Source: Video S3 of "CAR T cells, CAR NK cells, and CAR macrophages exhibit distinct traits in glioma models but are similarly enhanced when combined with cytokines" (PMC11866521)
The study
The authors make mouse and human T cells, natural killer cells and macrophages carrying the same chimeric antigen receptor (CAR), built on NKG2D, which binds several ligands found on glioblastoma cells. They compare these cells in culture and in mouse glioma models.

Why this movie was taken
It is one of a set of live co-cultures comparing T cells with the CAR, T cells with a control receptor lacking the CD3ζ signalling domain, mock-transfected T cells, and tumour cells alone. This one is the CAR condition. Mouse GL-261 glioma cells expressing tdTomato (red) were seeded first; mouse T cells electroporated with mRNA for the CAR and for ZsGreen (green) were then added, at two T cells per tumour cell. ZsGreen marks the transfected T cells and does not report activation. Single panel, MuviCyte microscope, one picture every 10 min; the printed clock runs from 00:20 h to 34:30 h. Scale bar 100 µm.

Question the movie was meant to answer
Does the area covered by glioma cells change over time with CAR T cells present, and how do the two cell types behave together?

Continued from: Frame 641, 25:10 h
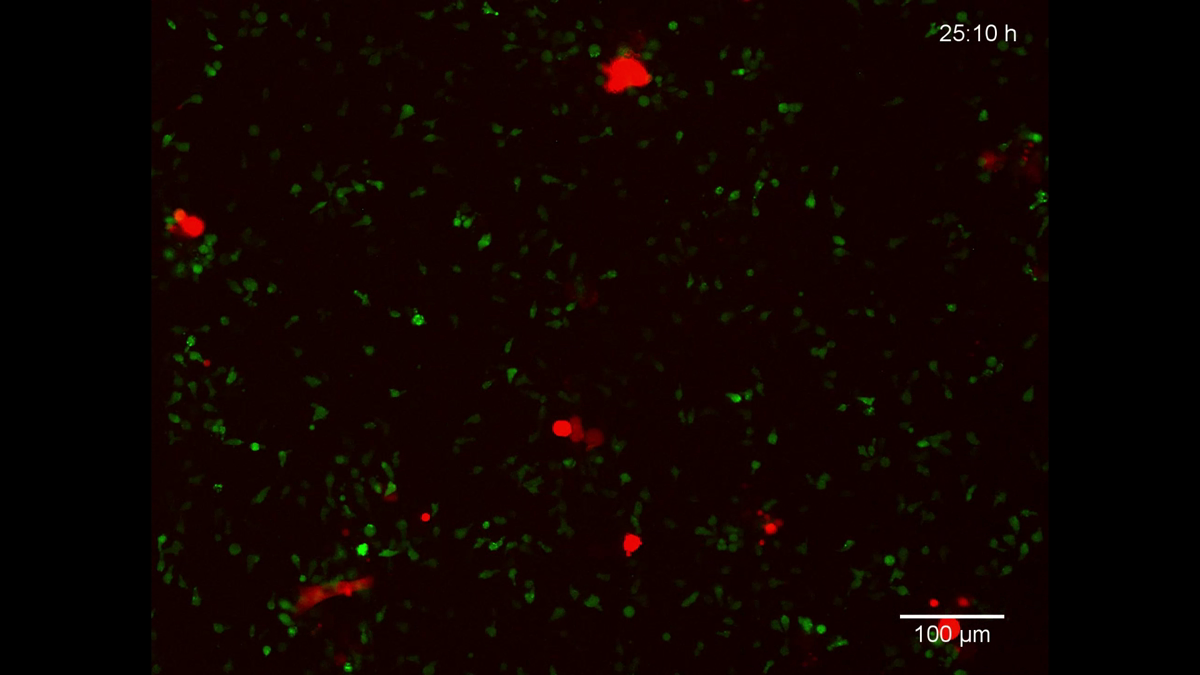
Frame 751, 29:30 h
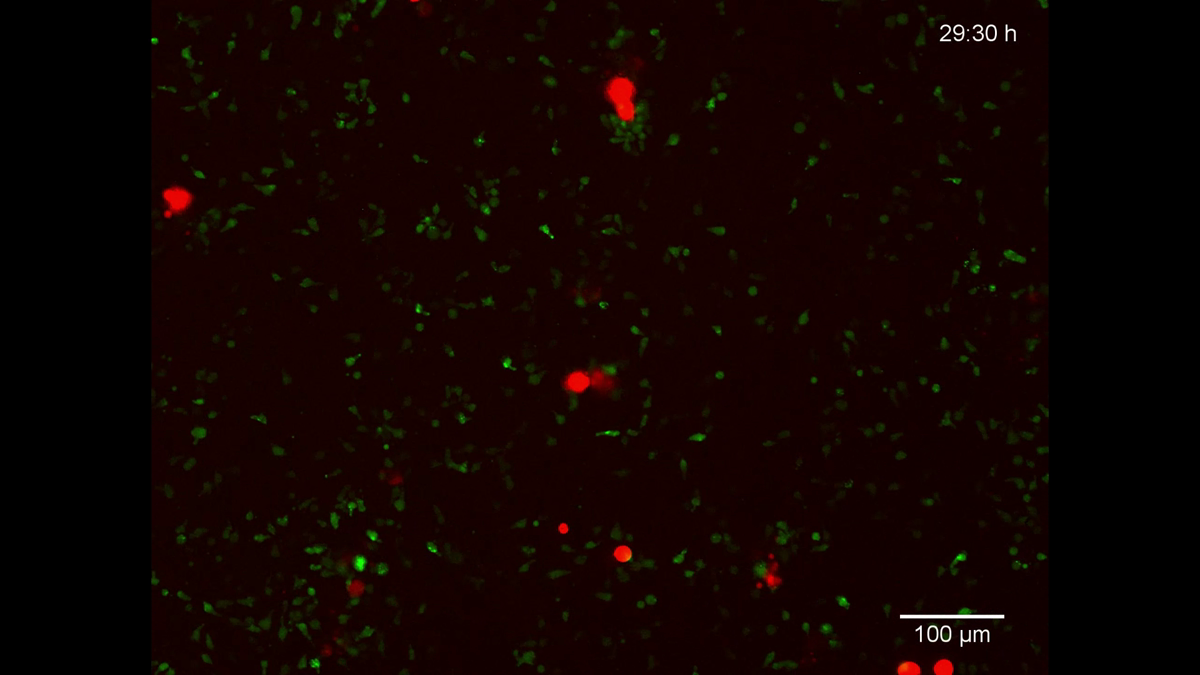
The CAR T cells' ground stays cleared, because renewed glioma spreading does not last. The lower-left band widens into a tailed triangle about 85 µm long by 25:50–26:10 h, with T cells along it, withdraws its tail by 26:20 h and is compact by 26:30 h. It stays bright until 28:00 h, but from 28:10 h only dim bodies are there, and one small remnant by 28:40 h. Renewed attack followed by tdTomato leakage fits this sequence, though the main body may have floated off. Near the scale bar, a second rounded body spreads from 26:50 h into a spindle about 65 µm long at 27:30 h, rounds at 27:40 h, extends once more and is round again at 28:00 h.

Loose survivors persist elsewhere. The jagged body in the lower centre is a smooth sphere again by 27:00 h and still bright, so its jaggedness did not mark imminent death. The top mass changes between lobed and round; at 29:30 h T cells bunch against its lower lobe, showing that they can still gather at a target. The central bright body and its dim ghosts turn around one another as they move, so they are joined to each other but barely to the dish.

Loose T cell clusters without visible tdTomato also form at 28:40–29:30 h, supporting T cell-to-T cell adhesion.

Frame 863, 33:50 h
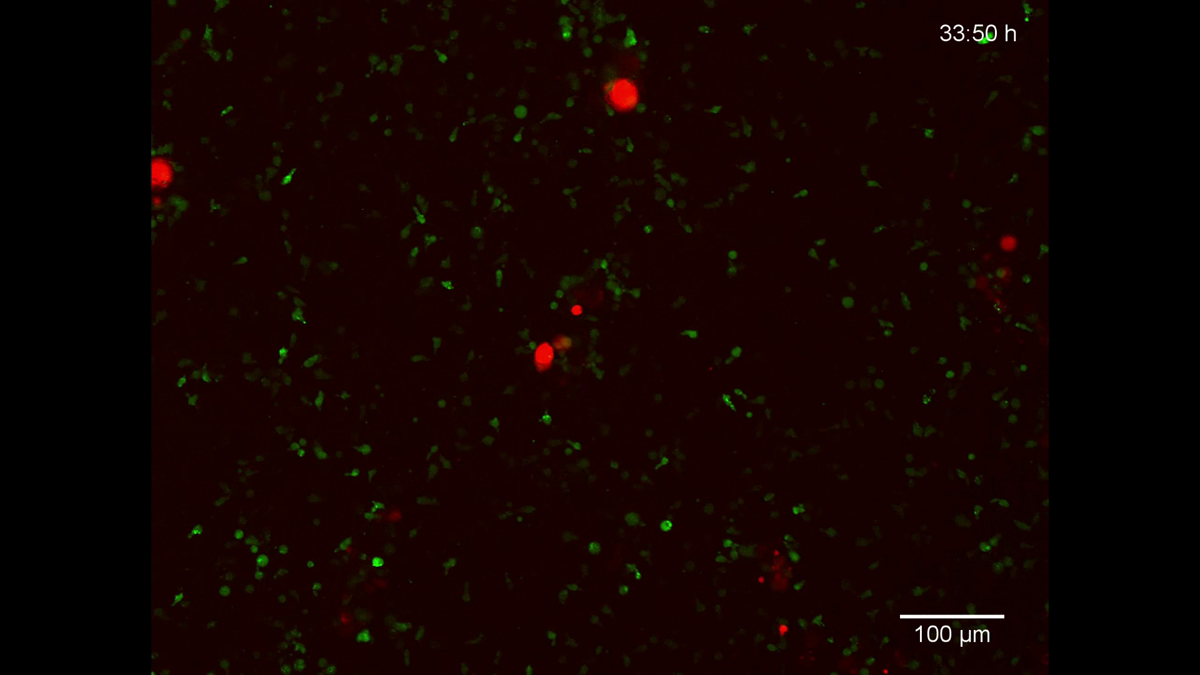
The CAR T cells keep the ground clear, but they do not eliminate every loose glioma remnant. The T cell bunch at the top mass still overlaps its lower lobe at 30:10 h, then disperses by 30:50 h. The mass becomes a smooth sphere, about 30 µm wide, and stays bright through 33:50 h. Its membrane has therefore probably not ruptured, although the lower lobe may have merged or broken off.

Four bright spheres leave their positions by 30:10 h. A small one, apparently the same body, moves about 200 µm and lodges beside dim debris by 31:40 h, so drift better explains these losses than simultaneous lysis. The lower-right fragments instead fade in place, consistent with tdTomato leakage.

The central bright body and its ghosts keep swinging around one another as the ghosts shrink, as loosely tethered bodies would. T cells gather around the dim residue above them at 33:50 h, perhaps held by debris or by one another. No glioma cell visibly re-spreads.

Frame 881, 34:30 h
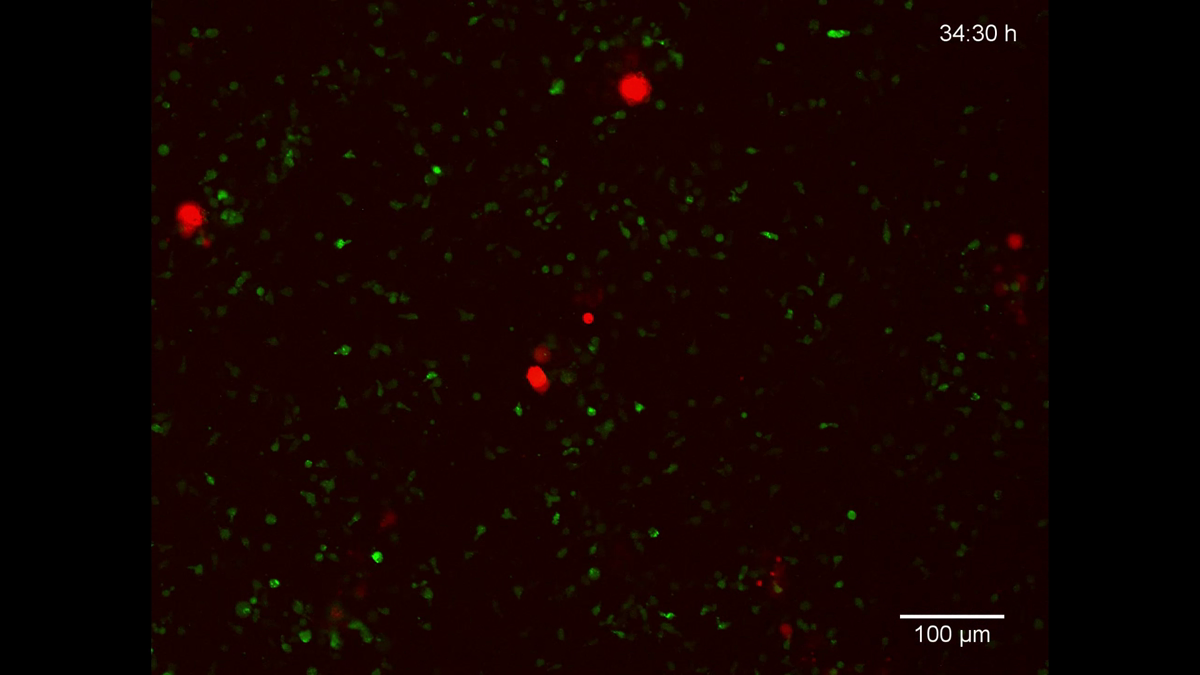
The CAR T cells end the movie patrolling cleared ground, and their remaining contacts are brief. The group around the central dim residue disperses by 34:20 h although the residue stays, so debris alone is not a lasting hold. A star-shaped cluster without visible tdTomato appears at 34:10 h; at 34:20 h that spot is empty and only a looser group lies nearby, consistent with weak, reversible T cell-to-T cell adhesion.

The remaining bright glioma bodies are rounded and unanchored. The top sphere stays filled, as does one hovering near the left edge with T cells beside it, so their membranes are probably intact, though viability is unknown. The central body and its ghost swing around each other again, supporting loose tethering.

Over 34 h, the area filled by glioma tdTomato falls to about 7% of its starting value, and what is left is loose bodies and debris. Most spread cells are lost within about 11 h, and the later re-spreading of single cells lasts hours at most. Contact followed by collapse and tdTomato loss supports killing, but drift removes some bodies too; the control co-cultures must show how much depends on CAR signalling.

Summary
NKG2D-CAR T cells crawl, meet glioma cells and probably kill them through ligand recognition, CD3ζ signalling and granule release, though none of these steps is labelled here. At 00:20 h the T cells are dispersed and most glioma cells are spread. From 00:50 h, T cells linger at targets, and by 01:30 h contacted broad cells round and bleb abruptly, while one glioma cell still divides at 01:20 h with a T cell beside it. By 02:50 h some bodies lose tdTomato, consistent with membrane rupture. T cells gather in groups that form, loosen and reform. Some targets hold for hours, such as the lower-central chain, which breaks by 04:50 h; others round and re-spread. Most spread cells are lost by about 11 h. T cells roughly double in number and dim by about half, which fits dilution and decay of ZsGreen. Later loss is slow and includes drift. Single cells re-spread at 15:40–16:10, 18:20–18:30, 23:50–26:10 and 26:50–27:50 h, but none keeps its ground. At 34:30 h T cells occupy cleared ground with a few bright, rounded glioma bodies.

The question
Yes: glioma area falls with CAR T cells present. Relative to 00:20 h, the area filled by tdTomato is about 70% at 03:30 h, 40% at 08:30 h, 27% at 11:20 h and 7% at the end. The remainder is loose bodies, so adherent territory falls further. T cells contact, accumulate around and leave targets, often before collapse (01:10–01:30 h) or tdTomato loss (02:50 h).

The companion movies run the other way: glioma area rises about 1.7- to 2.6-fold with mock T cells, with T cells lacking CD3ζ signalling, and with tumour cells alone. In the CD3ζ-lacking control, broad glioma cells stay spread for hours with T cells on them. Clearance therefore depends on CAR signalling, not contact alone. These are single fields with different starting densities, and no death marker is present, so how each cell was lost is only partly answered.

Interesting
First, several targets hold under T cell contact, then detach within 10–20 min (the chain at 04:30–04:50 h; the square cell at 08:40–09:00 h). Sublethal hits may add up until adhesion fails, as in other cytotoxic T cells (PMC8410835). Moderate confidence; test with faster imaging of calcium and caspase reporters while counting contacts.

Second, rounding is not death. The square cell spreads from a T cell-covered compact body at 06:50–08:30 h, and a late band reaches 85 µm by 25:50–26:10 h. Membrane repair or too few lytic hits could explain this, but glioma cells alone also round, divide and re-spread. High confidence in the reversal, low in the cause; track membrane-damage and caspase reporters, and block calcium-dependent repair.

Third, T cells form transient clusters without visible tdTomato (16:30, 28:40–29:30, 34:10 h). Similar clusters form in both T cell controls, so they need no CAR signalling; adhesion through LFA-1 and ICAM-1 is a candidate (PMC6143661). Moderate confidence, because dim debris could hide inside; image in three dimensions and block LFA-1.

